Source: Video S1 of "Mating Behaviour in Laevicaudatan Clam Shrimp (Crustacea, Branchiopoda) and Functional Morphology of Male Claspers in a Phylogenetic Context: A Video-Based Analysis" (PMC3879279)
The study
The authors film living males and females of the clam shrimp Lynceus brachyurus, collected from temporary ponds in Denmark, to describe their mating behaviour and how the male claspers (modified first trunk limbs) work.

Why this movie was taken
It is part of the general description of behaviour when several animals are kept together in small petri dishes or larger glass bowls, probably more crowded and warmer than in nature. Single view, ordinary colour video, no stain or treatment. Each animal is enclosed in a rounded, transparent, two-valved carapace. Females may carry clustered eggs under the carapace; males have claspers and a blunt rostrum, and carry no eggs. Animals swim mainly with the second antennae, partly with the trunk limbs. The original recordings were sampled at 25 frames per second; the playback speed of this file is not stated. No clock or scale bar. The match to the caption rests on file order, as the text's video citations do not all fit the captions.

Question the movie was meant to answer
How do the animals move, and how do individuals of either sex behave when they meet?

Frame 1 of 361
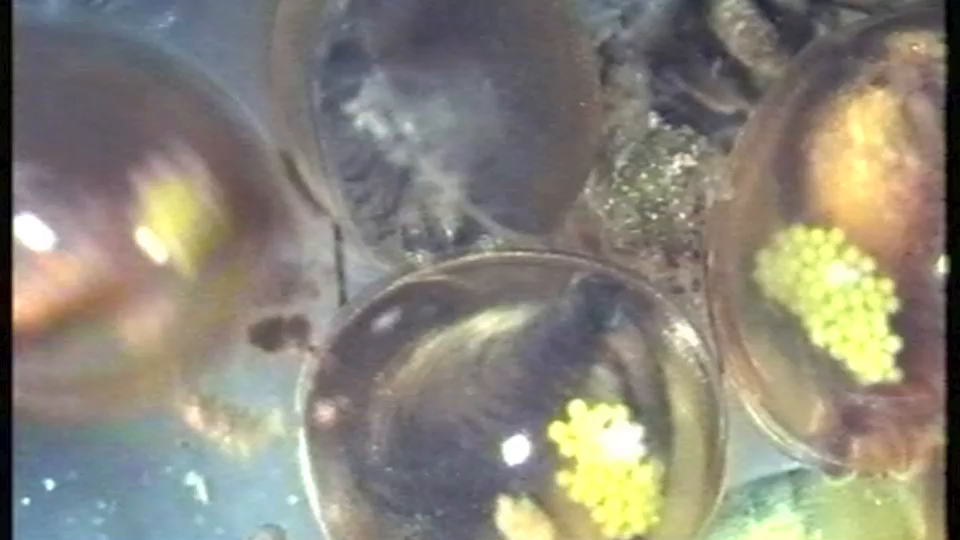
These are clam shrimp, *Lynceus brachyurus*, small branchiopods whose whole body fits inside a hinged, transparent two-valved carapace that an adductor muscle can pull shut. The second antennae drive most swimming, and a series of leaf-like trunk limbs beats between the valves, moving water that in branchiopods generally serves feeding and gas exchange. Females brood clustered eggs under the carapace, whereas in males the first trunk limbs are claspers that grip a female's carapace margin. The movie asks how these animals move, and whether they approach, ignore or seize one another when they meet in a crowded dish.

At least two animals here are brooding females: the central one and the one beside it each carry a compact mass of distinct round eggs. A third, blurred by motion or poor focus, has a similar patch that is probably a brood. The animal above the central female shows no clear eggs, but without a visible clasper or rostrum it could be a male or a non-brooding female. Fine, fringed trunk limbs show through the central female's valves. The animals lie close together or touching among debris, yet no clasping is evident, and one still frame cannot show who is swimming.

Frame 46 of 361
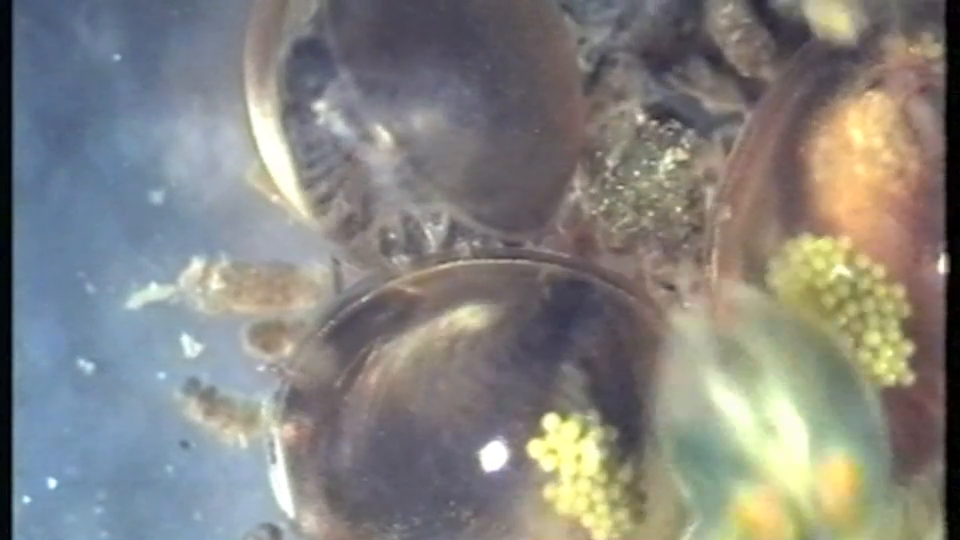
Two animals swim through the group while the two resting brooders stay put, so the contacts here look like traffic in a crowded dish and not mating. The blurred animal of the first frame was indeed swimming. As it slows and sharpens it shows a lobed egg mass under its carapace, so it is a third brooding female, and carrying a clutch does not keep a female from swimming. She leaves within about a dozen frames, past the upper animal, and neither neighbour pursues her. A long quiet stretch follows. Then, late in the interval, a paler animal pushes up from below over the gap between the two resting brooders, near where another pale animal lies. It is seen nearly edge-on, its two valves symmetrical about the midline, with paired orange patches that may be digestive or reproductive tissue. Its sex cannot be told.

The central female shifts slightly away as it passes, probably shoved, though her own movement is possible. Both broods remain in place under the carapace. The upper animal shows rows of fringed trunk limbs at its valve gape. No clasper grip is visible.

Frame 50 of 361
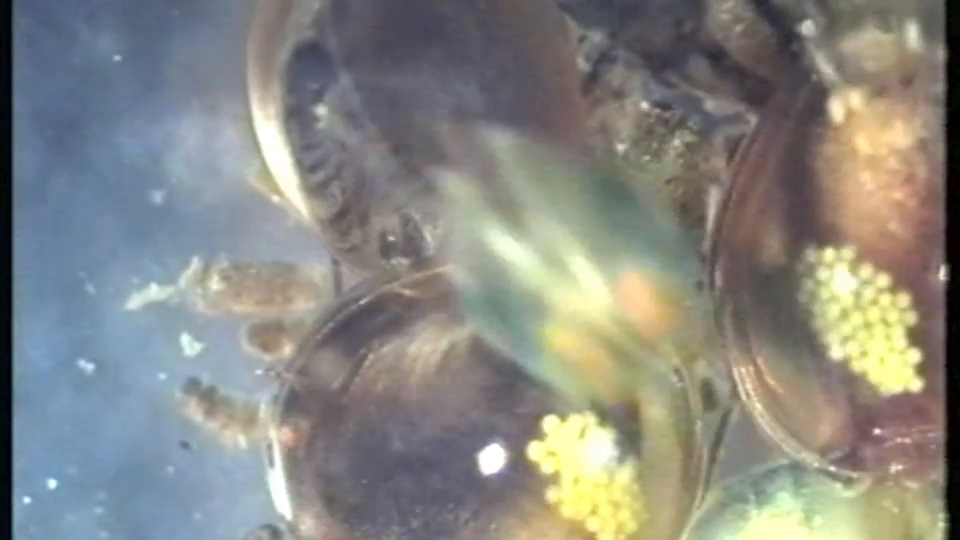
The pale animal swims obliquely over the central female toward the upper animal, covering most of its own body length in four frames. It turns as it goes and moves faster in the second half. Power probably comes mainly from the second antennae, but blur hides the strokes. Its leading end shows a cleft between the two valves, which probably lets the limbs work while the hinge holds the halves together. The paired orange patches ride in the trailing half, one on each side, and no egg cluster is evident, though its sex remains open.

It neither slows nor turns back at the brooding females, so nothing indicates mate seizure. The central female holds her place, while the right-hand female and her brood shift slightly away together, probably from contact or water movement, although her own limbs could contribute. Another pale animal still lies below her, unmoved by the passage.

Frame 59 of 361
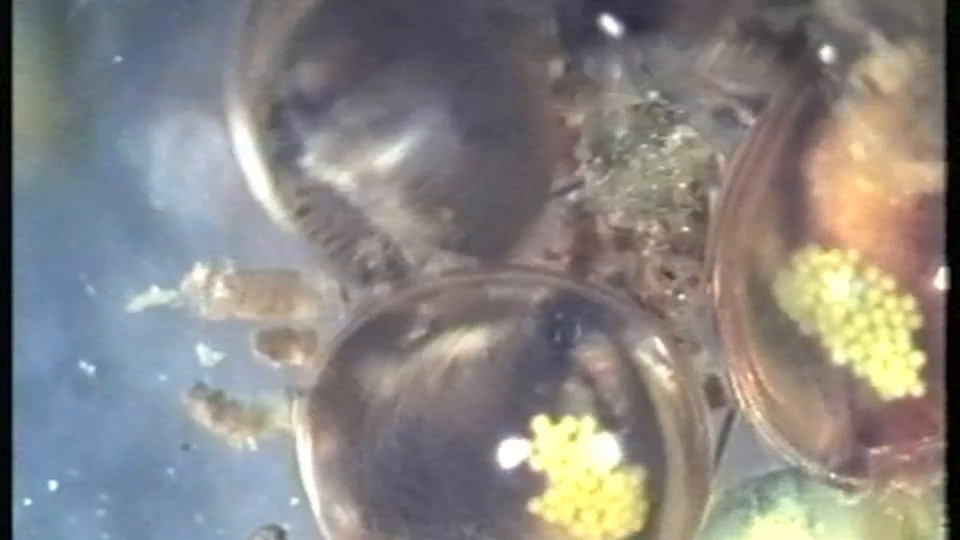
The swimmer crosses the upper animal without seizing it and heads into open water, ending this encounter as a pass rather than a mating attempt. It is fastest from just after leaving the central female until it clears the upper animal, then slows markedly as it moves off. Its blur there probably comes from a change of depth as well as motion, so the slowing may partly reflect swimming toward or away from the viewer. Its sex is still unresolved.

The right-hand female and her brood swing back as the swimmer leaves, exposing more eggs; this rebound supports passive displacement rather than escape. The upper animal then shifts and tilts while the central female moves slightly the other way. This comes in the last few frames, after the swimmer has gone and just as the dark, glossy edge of another animal enters the gap behind them. That arrival probably pushes or washes the two apart, although the upper animal's own limbs could contribute. The central egg cluster stays compact, so such jostling does not dislodge the brood. Neither animal gives chase.

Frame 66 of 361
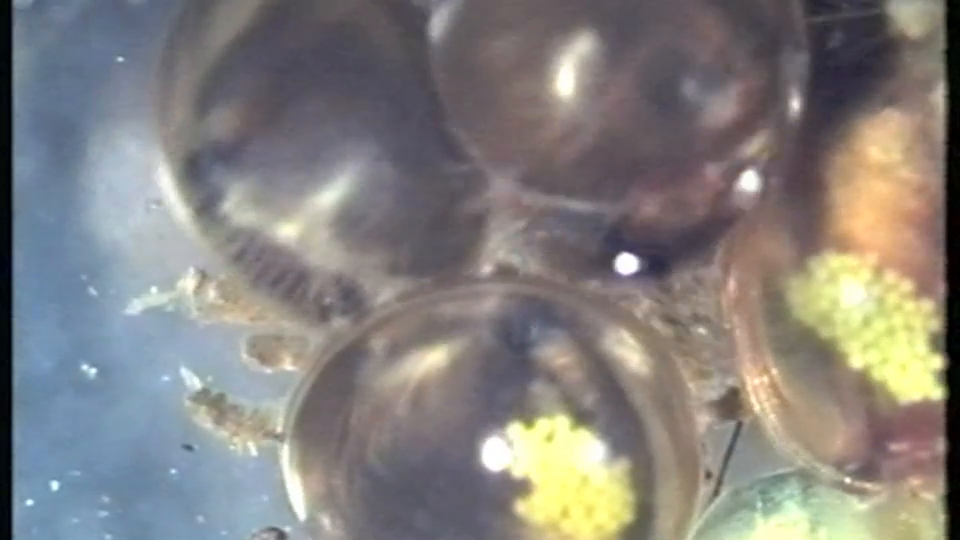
A new animal wedges itself into the gap between the upper animal and the right-hand female, and the crowd parts around it. It advances fastest early on, then slows and almost stops just short of the central female. A dark, glossy part leads, projecting beyond the pale carapace edge. This is probably the head, which laevicaudatans can hold outside the gaping valves, though blur hides the rostrum and antennae that would confirm it. No egg mass is evident, but its sex remains open.

The upper animal is pushed aside, mostly during the fast entry, while the central and right-hand females each shift only slightly away. These opposite displacements suggest contact or displaced water rather than coordinated escape. Both broods stay in place, and no clasper grip is visible; the halt alone does not show courtship.

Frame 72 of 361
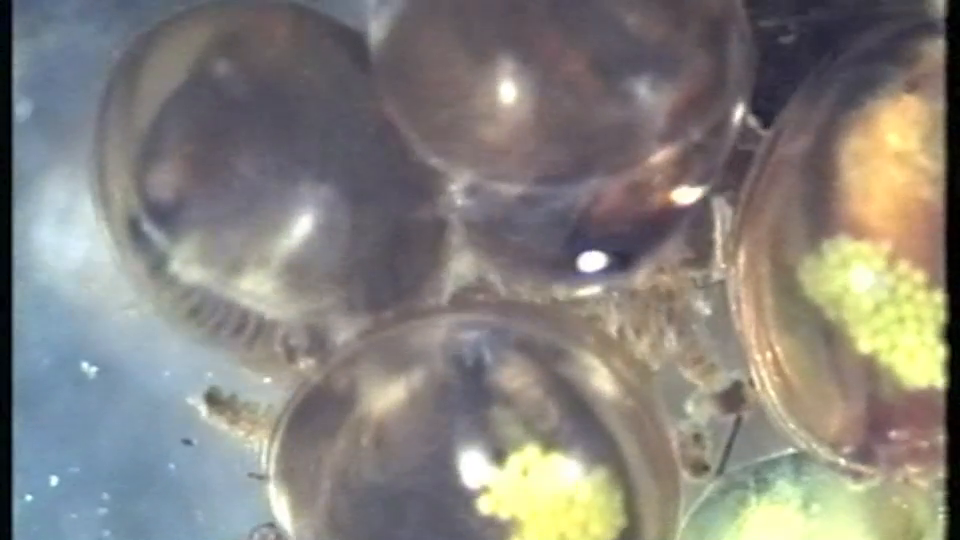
The newcomer has not stopped but is forcing its way in sideways, so the halt in the last note was only a pause. It slides steadily past the right-hand female, pushing the upper animal ahead of it, as expected when one animal shoves another by contact.

The dark leading part, now sharper, tapers beneath the carapace and rocks slightly relative to it, which strengthens its identification as a movable head. Beside it, loose brownish fragments and fine strands in the gap are stirred and rearranged from frame to frame. They look like the debris that lay there before rather than the animal's own bristles, so they show moving water but not which limb moved it.

Both females give way by similarly small amounts, a few percent of a body length, and in different directions: the central female away from the newcomer's head from the start of the interval, the right-hand female to the other side. The crowd is therefore being wedged apart, by contact or displaced water, rather than one female being pushed by a limb beat. No clasper grip is visible, and the newcomer's sex is still open.

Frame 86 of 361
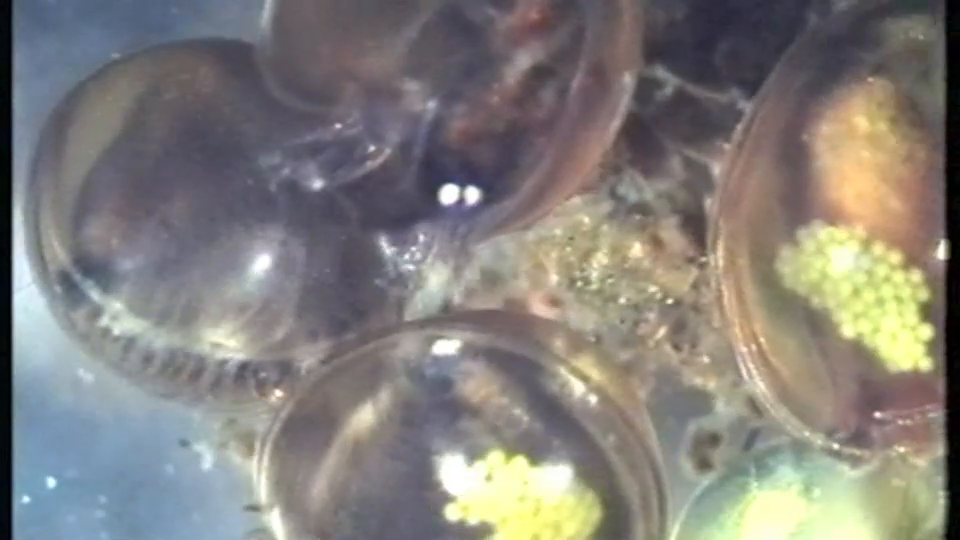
The newcomer stops forcing its way forward and settles against the upper animal, rolling as it does so until its gape faces the viewer. Both animals move together at first. The upper animal then halts about halfway through the interval, while the newcomer creeps a little farther, as expected once its thrust fades. The roll brings a second valve margin into view, with the dark, glossy part lying between the two valves. That position fits the proposed head, though the rostrum still cannot be made out.

A transparent, jointed-looking appendage emerges beside it over the upper animal. It is probably a second antenna, which could brace or steer the animal; a clasper is not excluded, but no hold on a valve margin is evident.

The loose debris stays behind in the gap as the newcomer moves on. Both broods remain in place. Another pale animal briefly passes the right-hand female, and neither responds visibly.

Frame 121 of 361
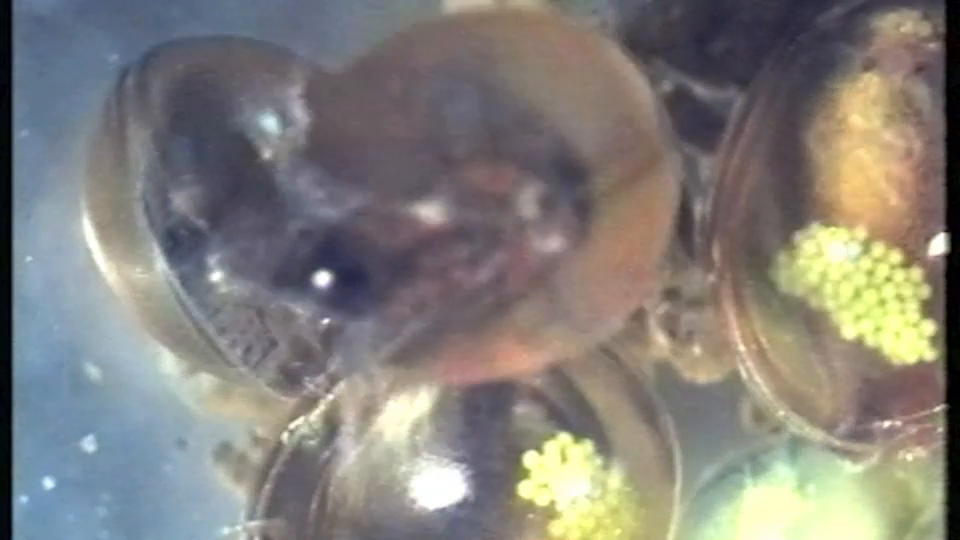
The newcomer had not settled: it keeps turning against the upper animal, then slides down over the near edge of the central female, moving fastest in the last few frames. The slide brings almost its whole carapace into view. Its reddish internal tissue, possibly gut or other organs, shows through the valves, but no egg mass does. It is therefore probably a male or a non-brooding female.

The upper animal stays roughly in place at first, then rolls toward edge-on late in the interval, exposing a second valve margin. Its far side shifts toward the newcomer, so simple shoving fits less well than before. Torque from the moving contact, its own limb strokes or a grip could all turn it. The dark head-like part of the newcomer remains against it, but no clasper can be seen on a valve edge, so mating is only a possibility.

The central female rolls slightly early on, carrying her compact brood sideways within her outline, before the newcomer overlaps her. The right-hand female hardly moves, which suggests that the disturbance stays local.

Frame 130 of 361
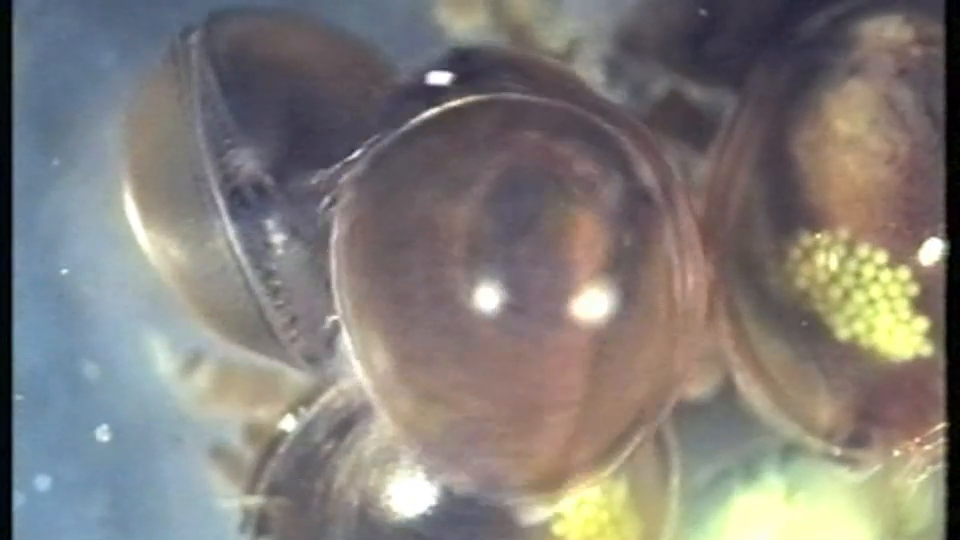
The newcomer first lines up symmetrically, then rolls rapidly onto its side and over the central female. Early on, its probable head points toward the upper animal, with reddish tissue in two rows behind it and the paired valve edges meeting at the rear, probably a view into the gape. Thin processes briefly spread from both sides of the head end. These are probably the second antennae in mid-stroke, which strengthens the head identification. No egg mass appears in this view or through the broad flank shown later, so a brooding female is unlikely, though sex stays open.

Most of the roll comes after this symmetric pause and eases at the end, as expected from an asymmetric limb stroke or a push off a neighbour. The upper animal keeps turning edge-on and drifts slowly toward the newcomer, but does not roll in step with it. That argues against a rigid clasper hold, and none is visible. The central female's brood becomes partly covered, not visibly dislodged, and the right-hand brooder hardly reacts.

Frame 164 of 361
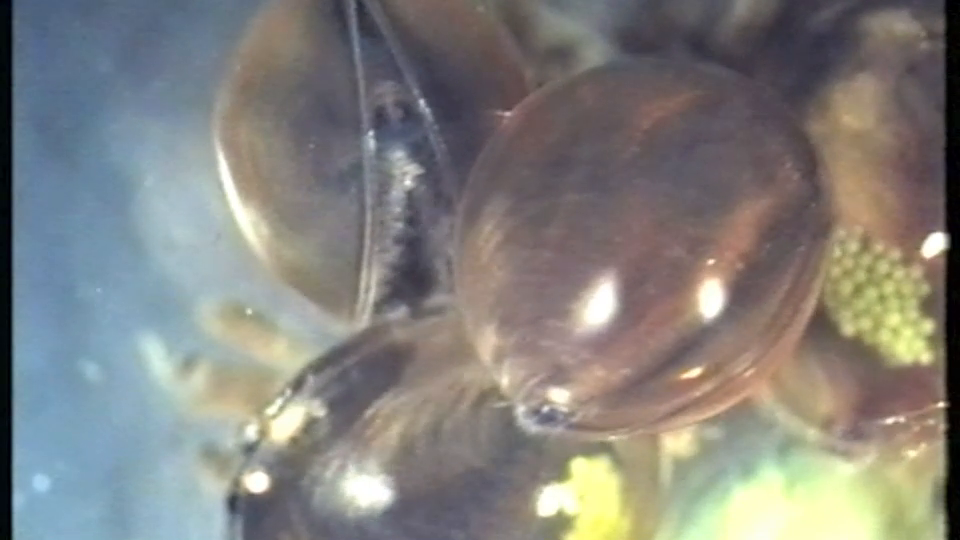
The newcomer slides off the central female toward the right-hand brooder, slowly and steadily compared with its earlier roll, and partly covers that brood. The upper animal drifts the same way at nearly the same pace, while the right-hand female and nearby debris hold still, so this is real shared movement. It reopens the possibility of a link that the last note argued against. Fine bristles, probably antennal setae, span the narrow gap early on, but no clasper shows on a valve edge, and water drag or the upper animal's own strokes could explain the following.

As it drifts, the upper animal turns its gape into view, revealing dark and whitish material, probably head and trunk limbs, between two diverging valve edges. Turning alone could account for this; the valves may also be opening.

A bristly tuft appears early at the newcomer's other end, where a reddish band converges. It is possibly the trunk's rear with the gut leading to it, though limb tips are not excluded. The central female rises slightly, her fringed limb rows showing faintly, with her brood in place.

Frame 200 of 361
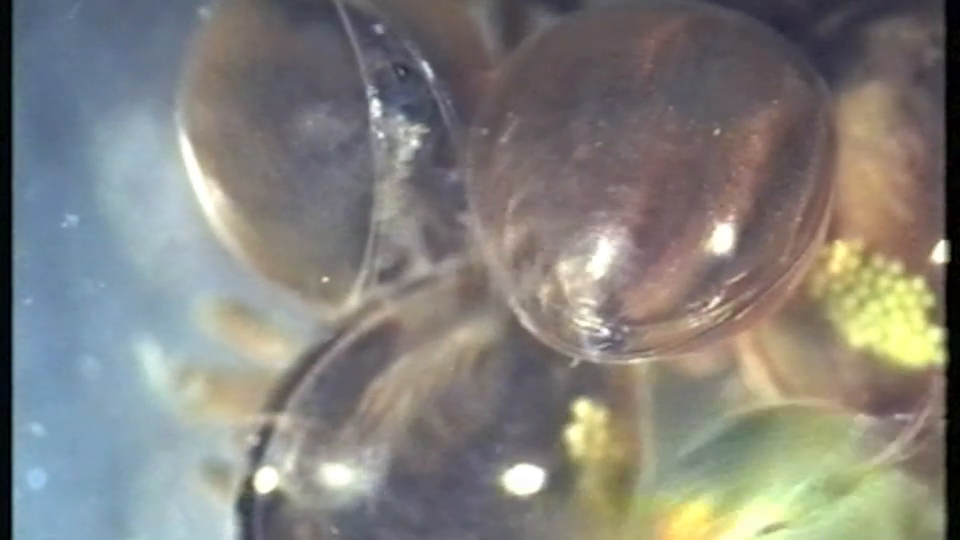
A long near-rest ends when another pale animal pushes up from below between the two brooders, and most of the cluster shifts in the last few frames. Until then the newcomer and upper animal only creep together, first toward the right-hand female and then slightly back. During the surge the newcomer, the upper animal and the central female are all carried the same way, away from the visitor, by similar amounts of roughly a tenth of a body length. The right-hand female hardly moves and the debris stays still, so the animals themselves are displaced. Animals in contact, pushed by one body or by its displaced water, would move like this whether or not any of them were linked, so the shared movement neither supports nor excludes a hold. No clasper is visible.

The newcomer's bristly tuft, exposed at its carapace margin until the surge, ends up behind the transparent valve edge. It may have been drawn in as a response to disturbance, but the roll alone could hide it. A small dark spot becomes clear at the upper animal's probable head, possibly an eye.

The central female's brood is carried up with her, its lower part covered by the visitor, so its narrower look need not mean that the eggs turned. The right-hand brood shifts slightly and stays clustered.

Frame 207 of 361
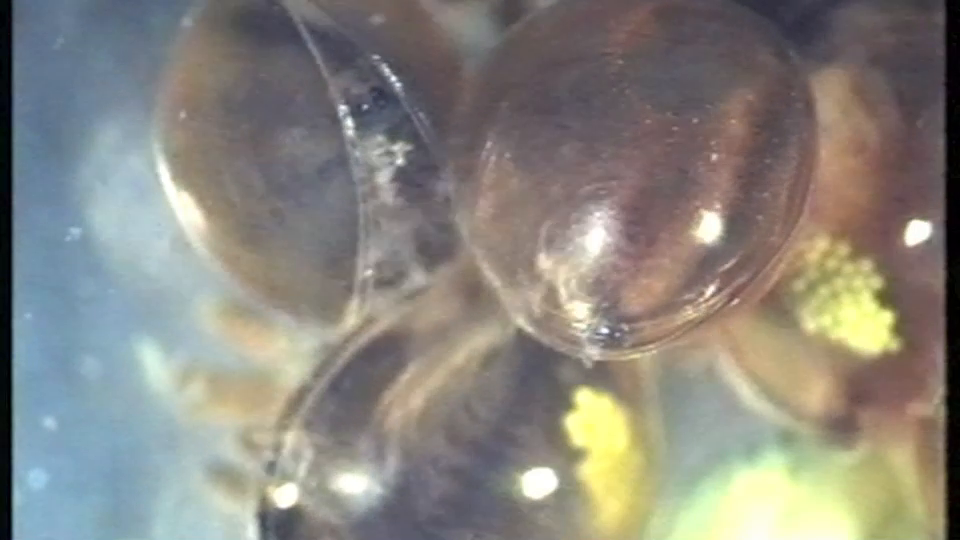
The pale animal's surge is only a brief visit: it drops back out of the gap within about three frames, without pausing at either brooder or being followed. A bright, blurred body remains below the gap, either the same animal now out of focus or one lying there already.

As the visitor leaves, it uncovers the central female's brood, and she then rolls and drifts toward the vacated space. Her dull brood becomes broader and brighter mostly after the visitor has cleared it, which fits eggs turning with her under the carapace and shows that none were visibly lost. The right-hand female moves the other way, toward the newcomer, mainly midway through the interval, and her brood narrows as if she too is rolling. A brownish edge, possibly another carapace, comes into view on her far side, so a push from there is possible. The newcomer and upper animal then shift in the same direction as she does, slowing little by the end. This order suggests a push passed through contact, although returning water or limb strokes could contribute.

The upper animal's gape stays exposed, and its whitish contents change outline, possibly from limb movement. No clasper grip is visible.

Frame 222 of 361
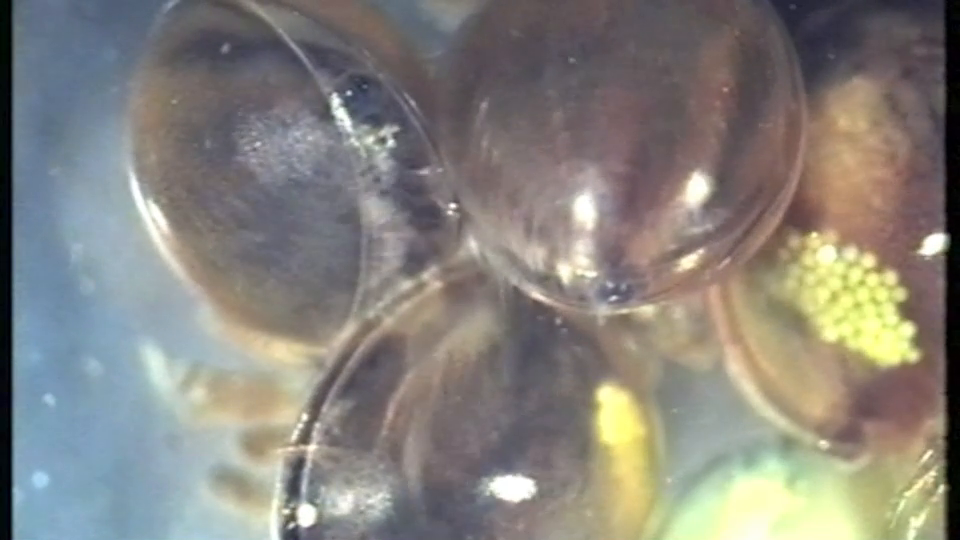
The cluster rocks back after the visitor's departure, and the two brooders now roll the opposite way. The central female's eggs shrink from a lobed mass to a narrow band near her carapace edge, while the right-hand brood broadens until many single eggs show. This supports passive turning, with each clutch still held together under its carapace.

The newcomer almost pauses at first, then backs away from the central female's brood at a fairly even pace. The upper animal edges outward throughout and turns more of one valve into view, its gape and head-like contents still exposed. Because their motions differ in direction and timing, a rigid clasper hold looks less likely, and no grip is visible. Contact, slow water movement and gentle limb strokes could all contribute.

A fringed structure appears beside the right-hand female late on. It may be limb or antennal setae, hers or a neighbour's, but debris is not excluded. Nobody pursues anyone, so this still looks like crowding rather than mating.

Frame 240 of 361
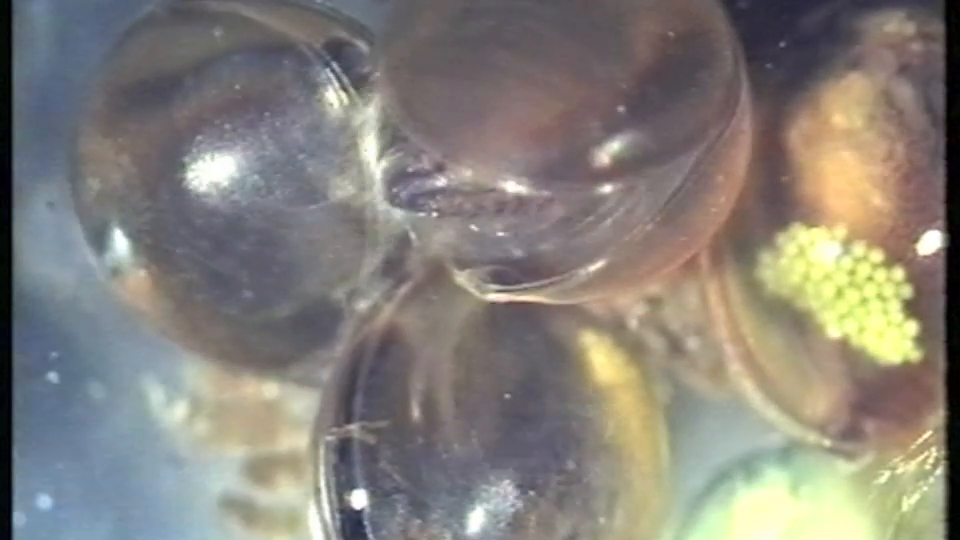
The newcomer and upper animal turn their gapes toward each other while travelling outward together, the closest sign yet of a possible link. The upper animal drifts first; the newcomer follows after a brief pause, and by the end both have moved about equally far. Both roll mainly in the second half. The newcomer's valve margins separate into view, exposing a dark, probable head against its neighbour and a beaded row behind it, probably trunk limbs. The upper animal swings its gape toward this head as more of one flank turns to the viewer.

Whitish strands, probably limb or antennal setae, bridge the contact. A clasper hold could couple such movements, so the last note's case against a link is weaker, but no clasper is seen on a valve edge, and pushing or limb strokes could still explain them.

The central female shifts the opposite way, as if pushed, while her brood dims but stays clustered. The right-hand brooder barely moves, so the disturbance stays local.

